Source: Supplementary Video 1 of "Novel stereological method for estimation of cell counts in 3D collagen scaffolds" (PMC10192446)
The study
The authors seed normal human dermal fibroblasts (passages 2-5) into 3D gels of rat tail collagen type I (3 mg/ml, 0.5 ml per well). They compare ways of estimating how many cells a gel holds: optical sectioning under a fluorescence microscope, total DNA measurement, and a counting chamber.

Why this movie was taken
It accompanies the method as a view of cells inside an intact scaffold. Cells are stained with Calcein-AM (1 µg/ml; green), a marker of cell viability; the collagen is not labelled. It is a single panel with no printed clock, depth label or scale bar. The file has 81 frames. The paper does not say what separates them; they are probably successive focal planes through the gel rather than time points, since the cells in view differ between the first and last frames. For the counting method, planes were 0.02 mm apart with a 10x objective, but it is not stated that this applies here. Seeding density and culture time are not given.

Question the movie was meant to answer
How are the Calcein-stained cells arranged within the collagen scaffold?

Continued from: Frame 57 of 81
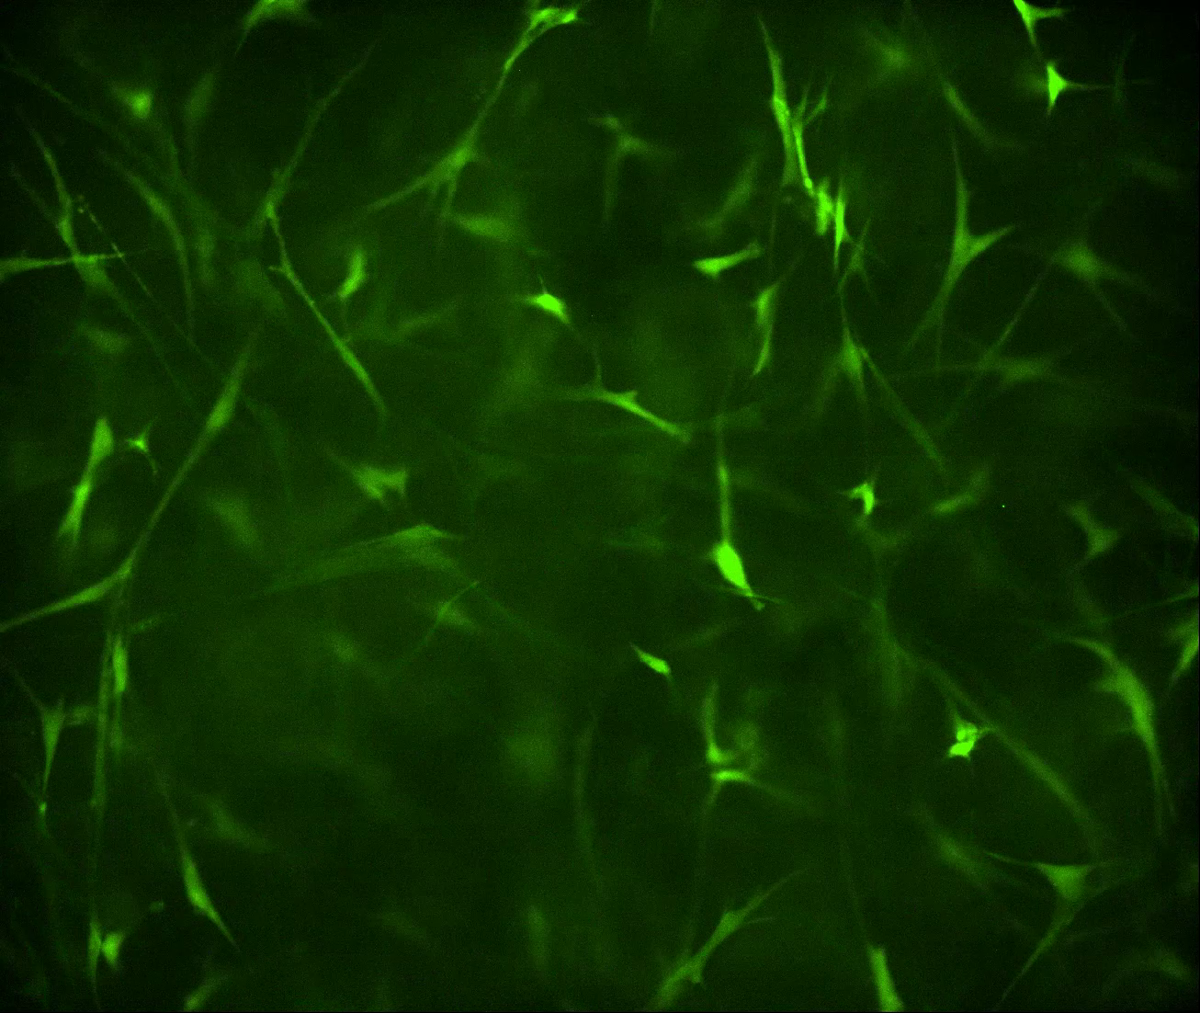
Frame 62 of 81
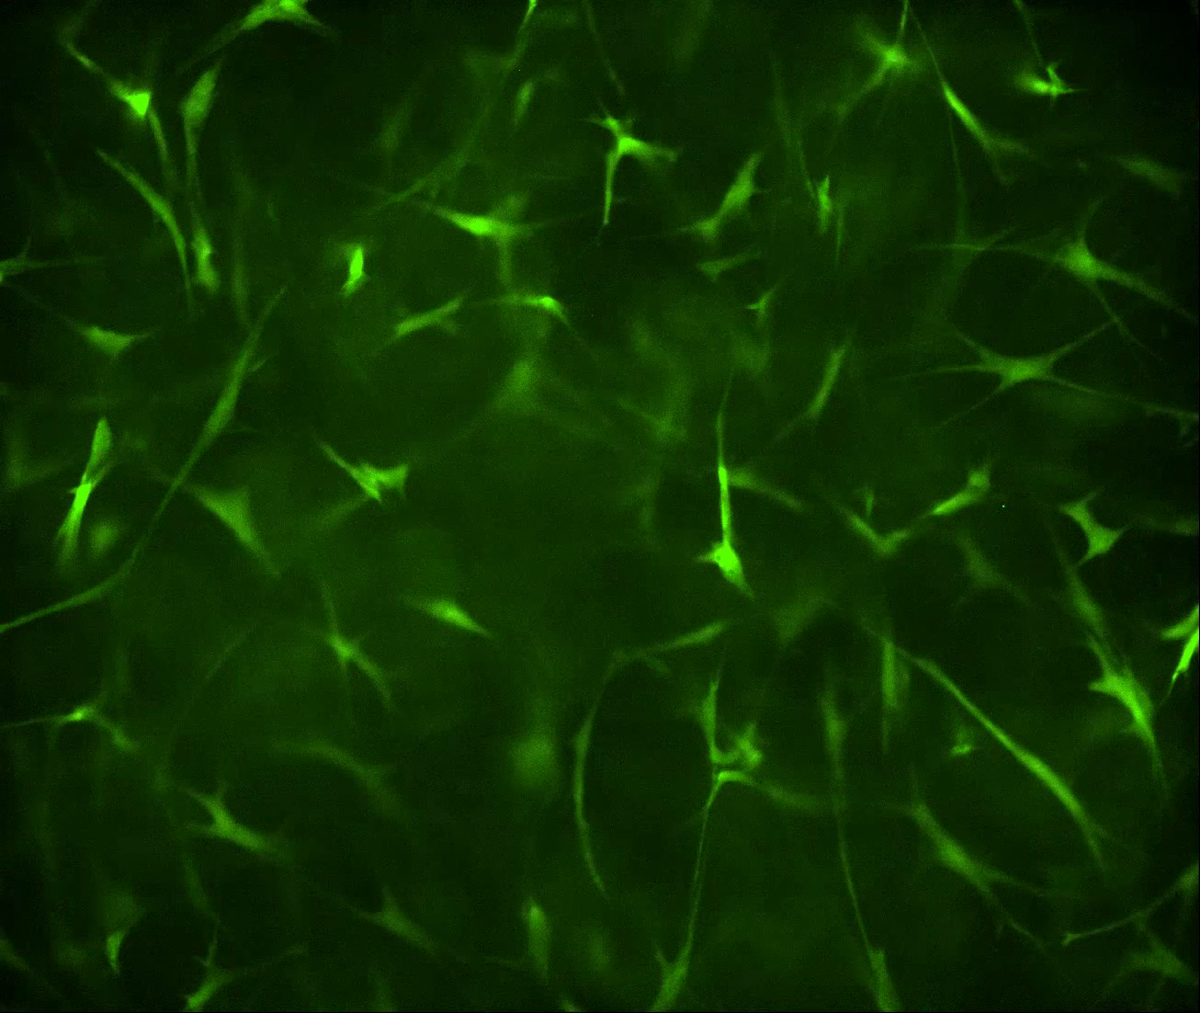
The fibroblasts reoccupy the lower centre, which looked almost empty a few levels earlier, so that gap was a local pocket in the gel rather than a region without living cells. An arched, slender cell and several branched ones sharpen there from blurs already in place, as the long left-hand strands, including the beaded process, fade.

Two long, thin processes now run steeply and nearly parallel through this region. One links a branched cell to a body below it, and the other joins a spindle to a blunt-ended body. Both suggest extension along taut local collagen, although neither tension nor junctions are shown. At right, two stellate cells spread fine arms in many directions instead, so neighbouring cells probably meet differently organised fibrils.

Near the centre, a small cell loses its fine thread to a fading spindle while a curved arm appears on its other side, consistent with a cell tilted through depth. The compact cell's long process gains a blurred side arm, either its own branch or a crossing neighbour.

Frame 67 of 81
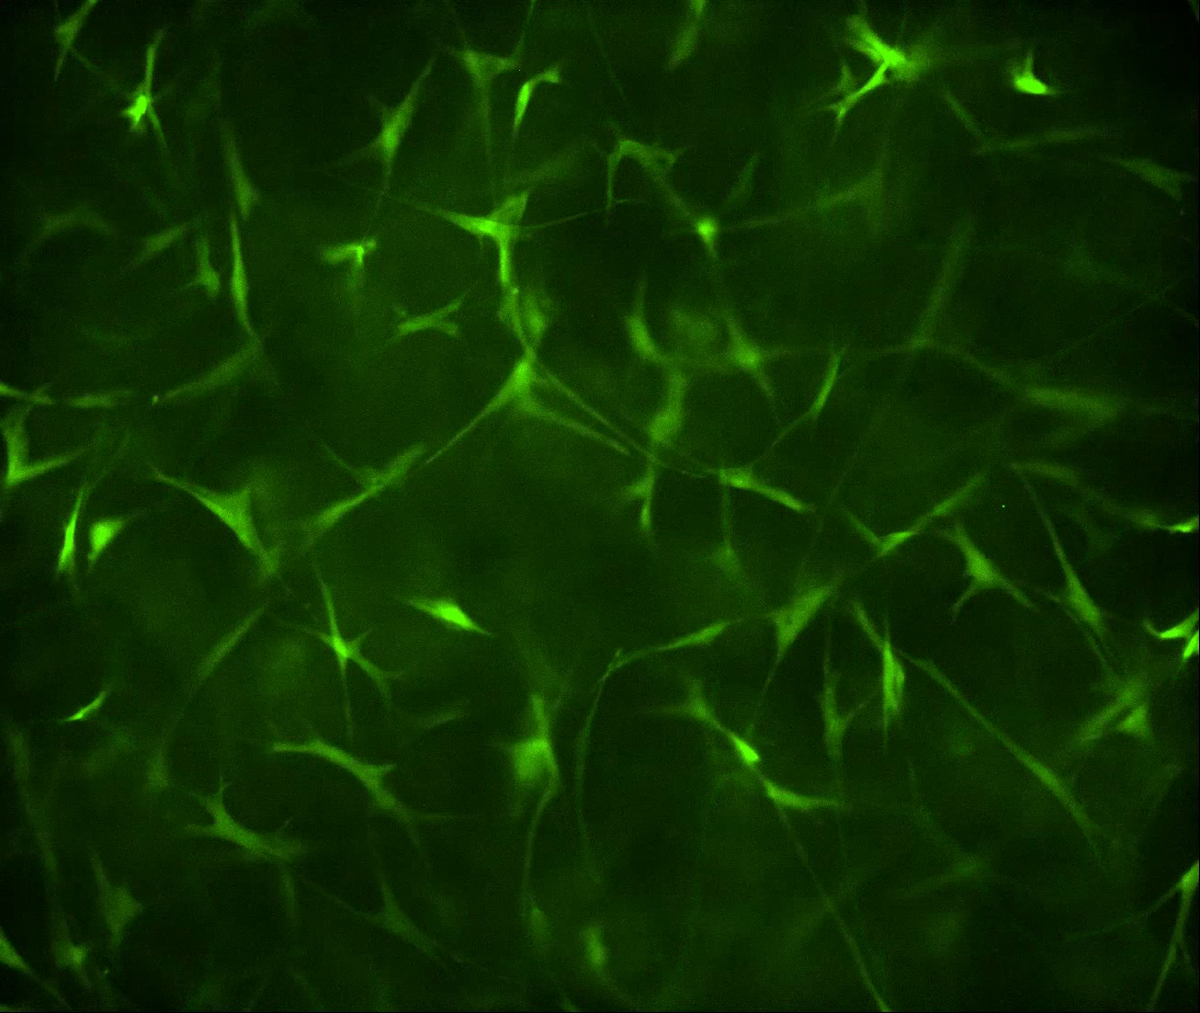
The fibroblasts at this level form the most branched meeting point seen so far. A large cell above the centre sharpens steadily from a blur already in place, sending one long arm toward a spindle on its left and two near-parallel arms to its right, the finer of which approaches another spindle. From above, a bright cell's process descends past a blurred body to its apex. Cells pulling from several sides would probably gather collagen into converging tracts, but neither the tracts nor junctions are shown, and one of the paired arms may belong to another cell.

The side arm on the compact cell's long process stays sharp as that cell fades, so it is probably a crossing neighbour. The steep process to the lower body also fades, while a differently angled thin strand appears beside it.

At right, the two stellate cells fade and a ragged, broad-armed cell sharpens above them, so living cells of varied shape still occupy each level.

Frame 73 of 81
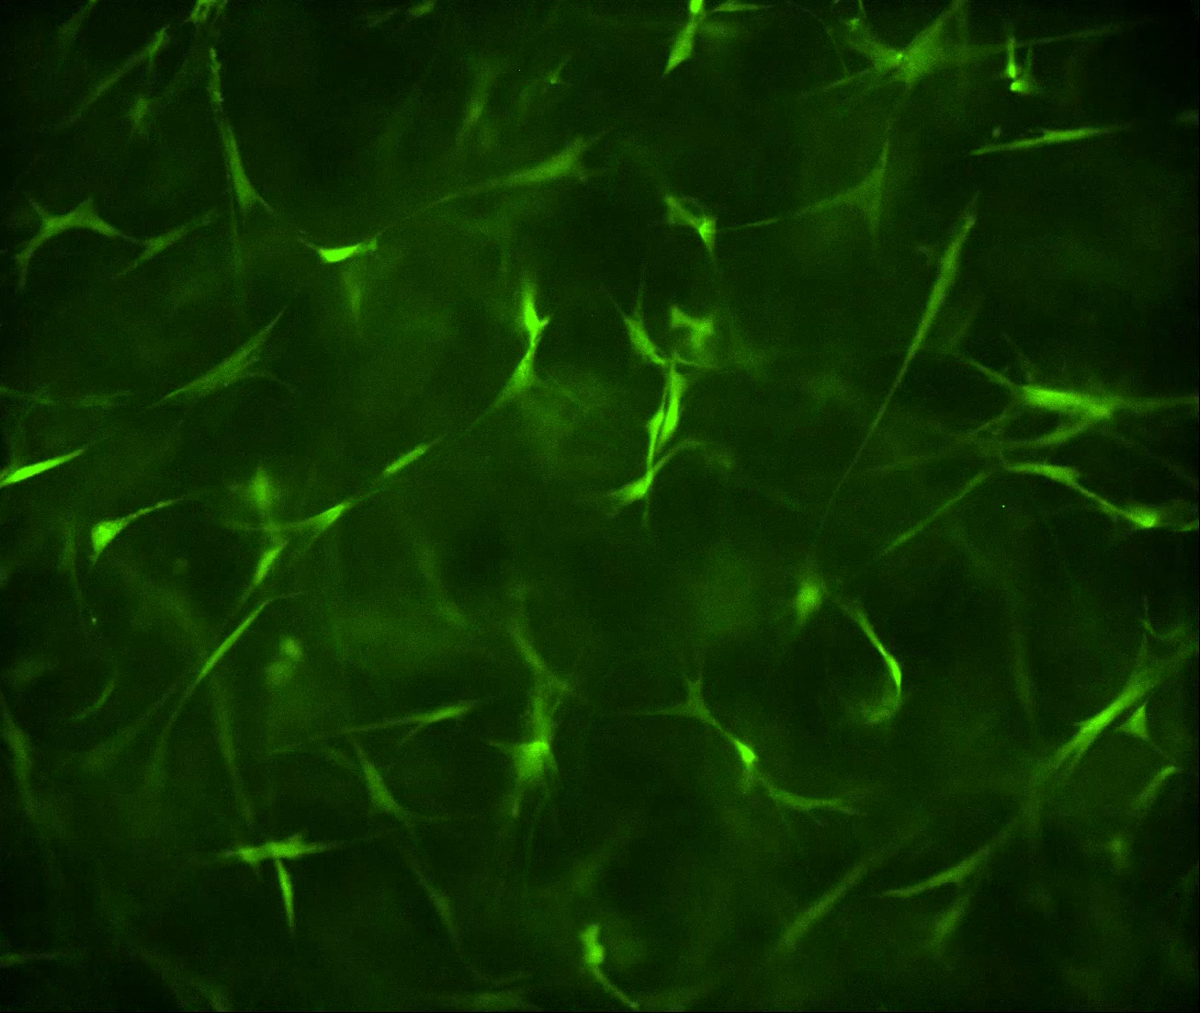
The fibroblasts at the branched meeting point belong to different depths, so fewer of them join there than I suggested. The descending process fades together with its upper cell, while the blurred body beside it sharpens into a compact, pronged shape continuous with the large cell's apex. It may be that cell's own upper arm or a second cell pressed against it. The paired right arms dim as the left arm stays visible, consistent with one tilted cell. The left-hand spindle now shows two bright swellings joined by a thin strand, so it could be two cells end to end.

Above, a small bright cell links by fine processes to a spindle on its left and a long cell on its right. At right, another cell sharpens with a long, straight process toward a compact body. Both alignments suggest shared collagen paths, though no junction is resolved. Near the centre, a body resolves into two close, parallel strands, either two cells or one with a calcein-poor gap. All sharpen in place, again fitting depth.

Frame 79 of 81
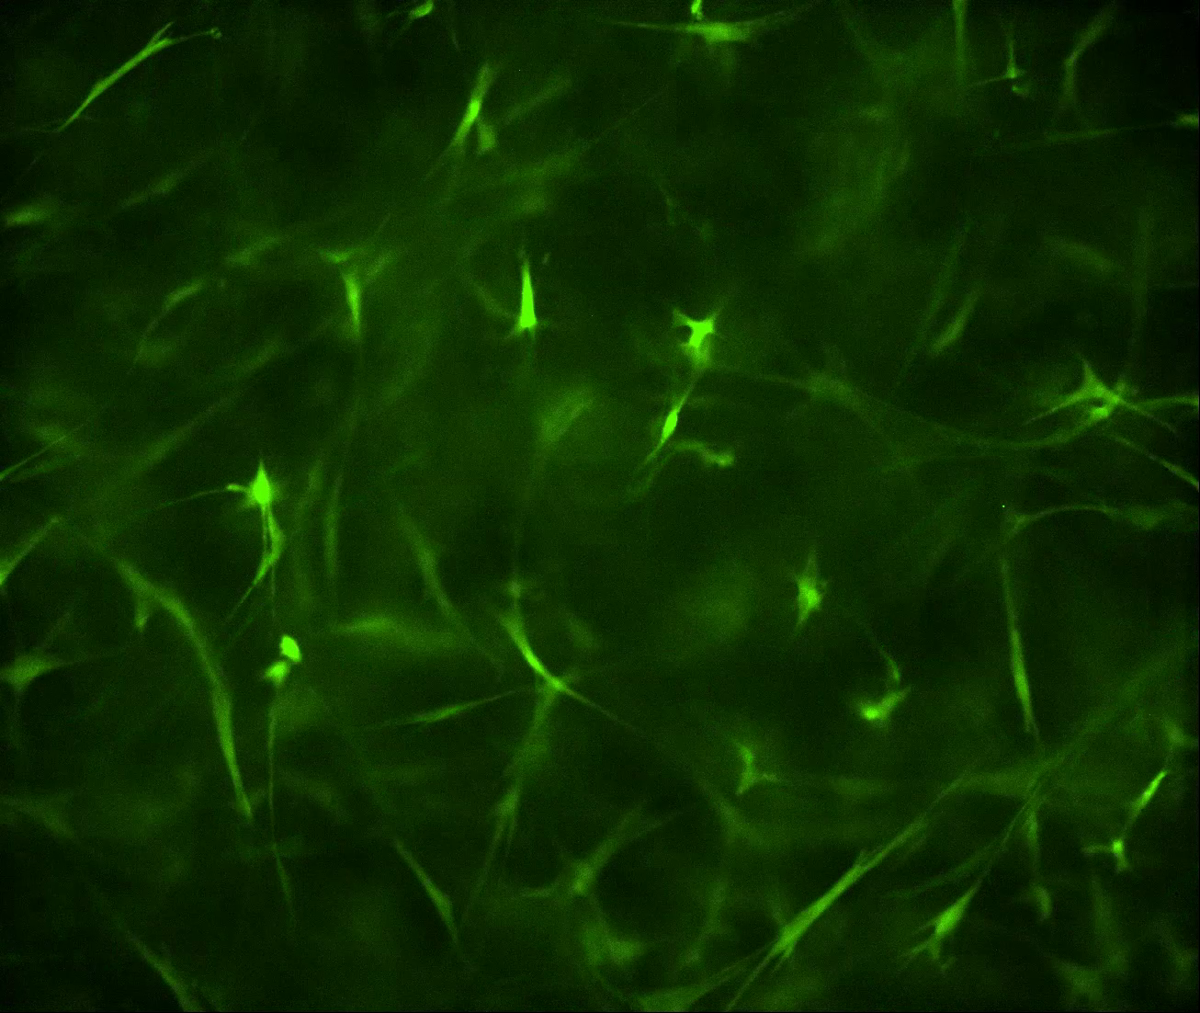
The fibroblasts at the branched meeting point separate further. The large cell and the two-swelling spindle on its left fade where they lie, while the pronged shape at the apex sharpens into a wedge with a faint thread below. It is therefore probably a second cell that had overlapped the first, not its upper arm.

The paired strands near the centre likewise now look more like two cells: one dims while the other remains as a slim spindle, tethered by a thin process to a four-pronged cell above. Close apposition is likely, but no junction is resolved.

At left, a small spiky body sharpens with two close, descending processes. Below it, two compact, touching bodies emerge from blurs already in place, one trailing a long fine process. They could be neighbours, a lobed cell or a recently divided pair; division itself is not seen.

Long spindles sharpen at left and lower right, so well-spread, calcein-retaining cells persist. Across the field, though, the area occupied by sharp cells falls by about 30%. Living cells may be sparser here, or more gel and overlying cells may be scattering their light.

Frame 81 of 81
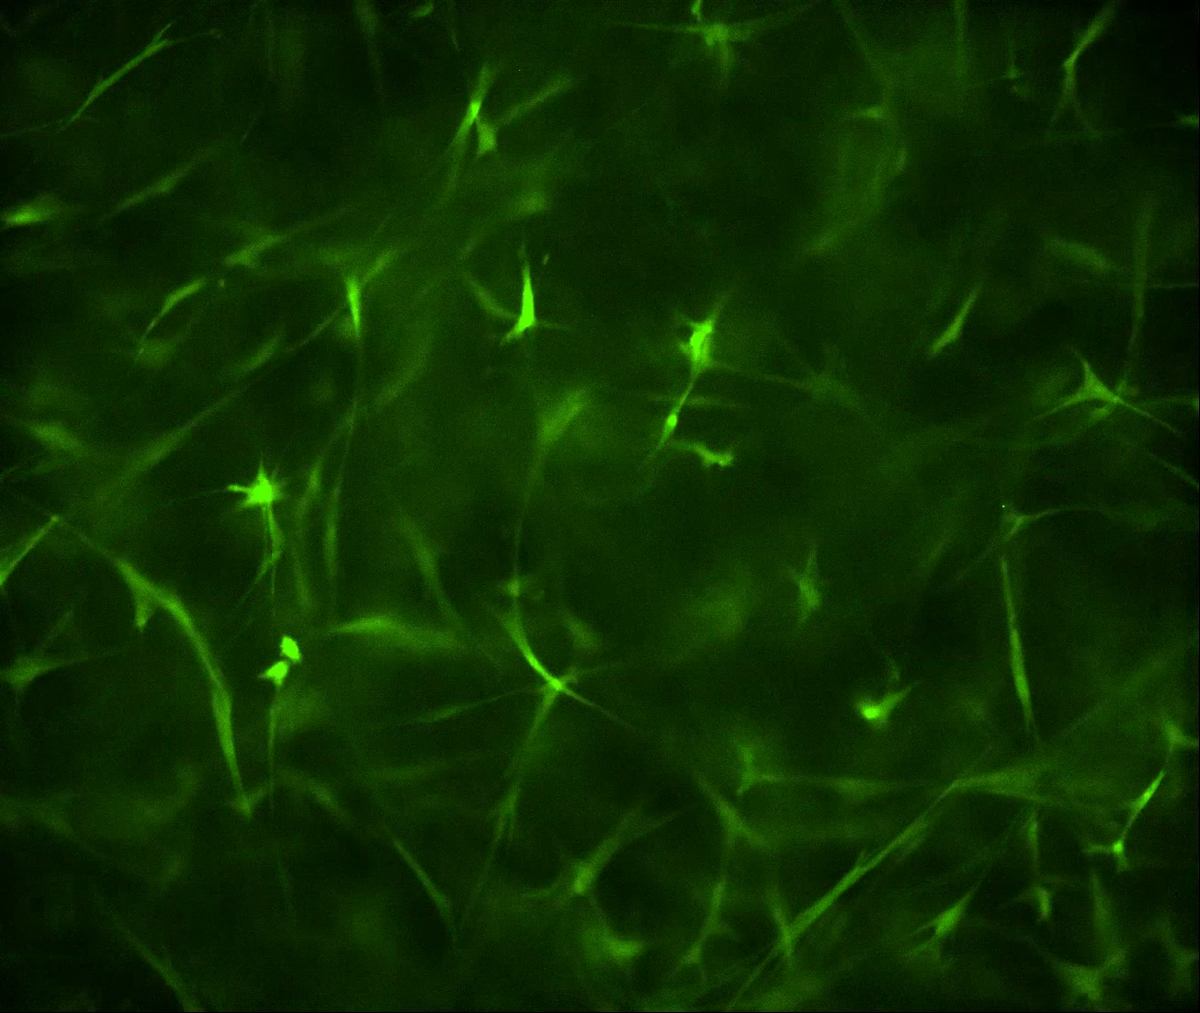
The fibroblasts still fill the gel at the last level, with new cells sharpening in place as others fade. Below the wedge-shaped cell, a blurred body now sends a long process down to the bent, crossing cell, so the faint thread I linked to the wedge may partly belong to this deeper neighbour. At lower right, a horizontal process emerges between a small three-armed cell and a broad body, while the steep strand crossing there fades. Apparent bridges thus keep changing with depth, and no junction is resolved.

The small spiky cell loses its long left arm but reveals more short spikes, consistent with processes at several levels rather than retraction. The two compact bodies stay touching, their relationship unresolved.

Overall, living fibroblasts are distributed throughout the sampled volume, mostly spread, variously oriented and only locally aligned. Because one cell can span levels and neighbours overlap, counting should assign each cell to a single plane.

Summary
Dermal fibroblasts live inside a collagen gel by attaching to fibrils and extending processes along them; in other gels this depends on integrins and actomyosin pulling. Calcein retention shows that the cells seen are alive; dead cells and collagen stay dark. The 81 frames are probably depth steps, because cells sharpen and fade in place without crawling, so no behaviour over time can be claimed.

Most cells are already spread at frame 1, as spindles or branched forms. Apparent chains and bridges are present from frame 7 and longest near frame 31, but several apparent single cells or contacts resolve into overlapping neighbours (frames 26, 45-53 and 73-79). The upper left, with a band below the topmost cells, is nearly empty of sharp cells around frames 41-45; the lower centre empties near frame 53 but is reoccupied by frame 62. Spread cells continue to frame 81, alongside a few compact or spiky ones. Many arms fade along their length, so cells probably tilt through several levels. One small-looking upper-left cell stays bright for about 25 levels, against about seven for most bodies, so it probably runs along the depth axis, unless two cells are stacked.

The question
The living fibroblasts are scattered throughout the sampled volume, mostly spread, pointing in many directions and aligned only locally in chains or parallel pairs. Spacing is uneven within a level, and gaps move between levels (frames 7, 41, 53 and 62). Pooled over all levels the regions even out considerably: each ninth of the field has sharp cells over about 1.5-3.6% of its area, whereas single levels range from none to about 8%. The authors' description of the distribution as homogeneous therefore fits the whole depth better than any one plane.

The movie answers the question partly. It clearly shows distribution, shape and orientation within planes. It does not show the spacing or total depth, because the step size and scale are not given, nor whether the whole gel is alike. Unlabelled collagen, undetected dead cells and overlap in depth leave matrix guidance, viable fraction and true cell contacts unresolved.

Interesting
First, fibroblasts often lie end to end or side by side (frames 17, 31 and 49) amid otherwise weak order. Traction may gather collagen into tracts that guide neighbours; dense bands do form between fibroblast pairs in fibrin gels (PMC10400639). The arrangement is moderately certain, the cause is not. Collagen reflection or second-harmonic imaging, with and without blebbistatin, would test it; N-cadherin and connexin 43 staining would test for junctions.

Second, some thin processes are beaded, along the left-hand bridge and at the far end of the broad fan-shaped cell (frames 51-57). Beads could be varicosities, retraction remnants or damage. Confidence is low, since cell fragments or overlap could look similar. Time-lapse at one depth with a membrane dye would separate these.

Third, more separate structures are in view at frames 51-73 (about 55-70 per level) than at frames 1-46 (about 35-50), and the area of sharp cells then falls by about a third by frame 81. Cells may have settled before the gel set, or gathered toward one face; the late fall may be fewer cells or light scatter in deeper gel. Confidence is low, because one cell can appear as several pieces. Confocal nuclear counts across full depth, comparing gels inverted during setting with upright ones, would test settling.

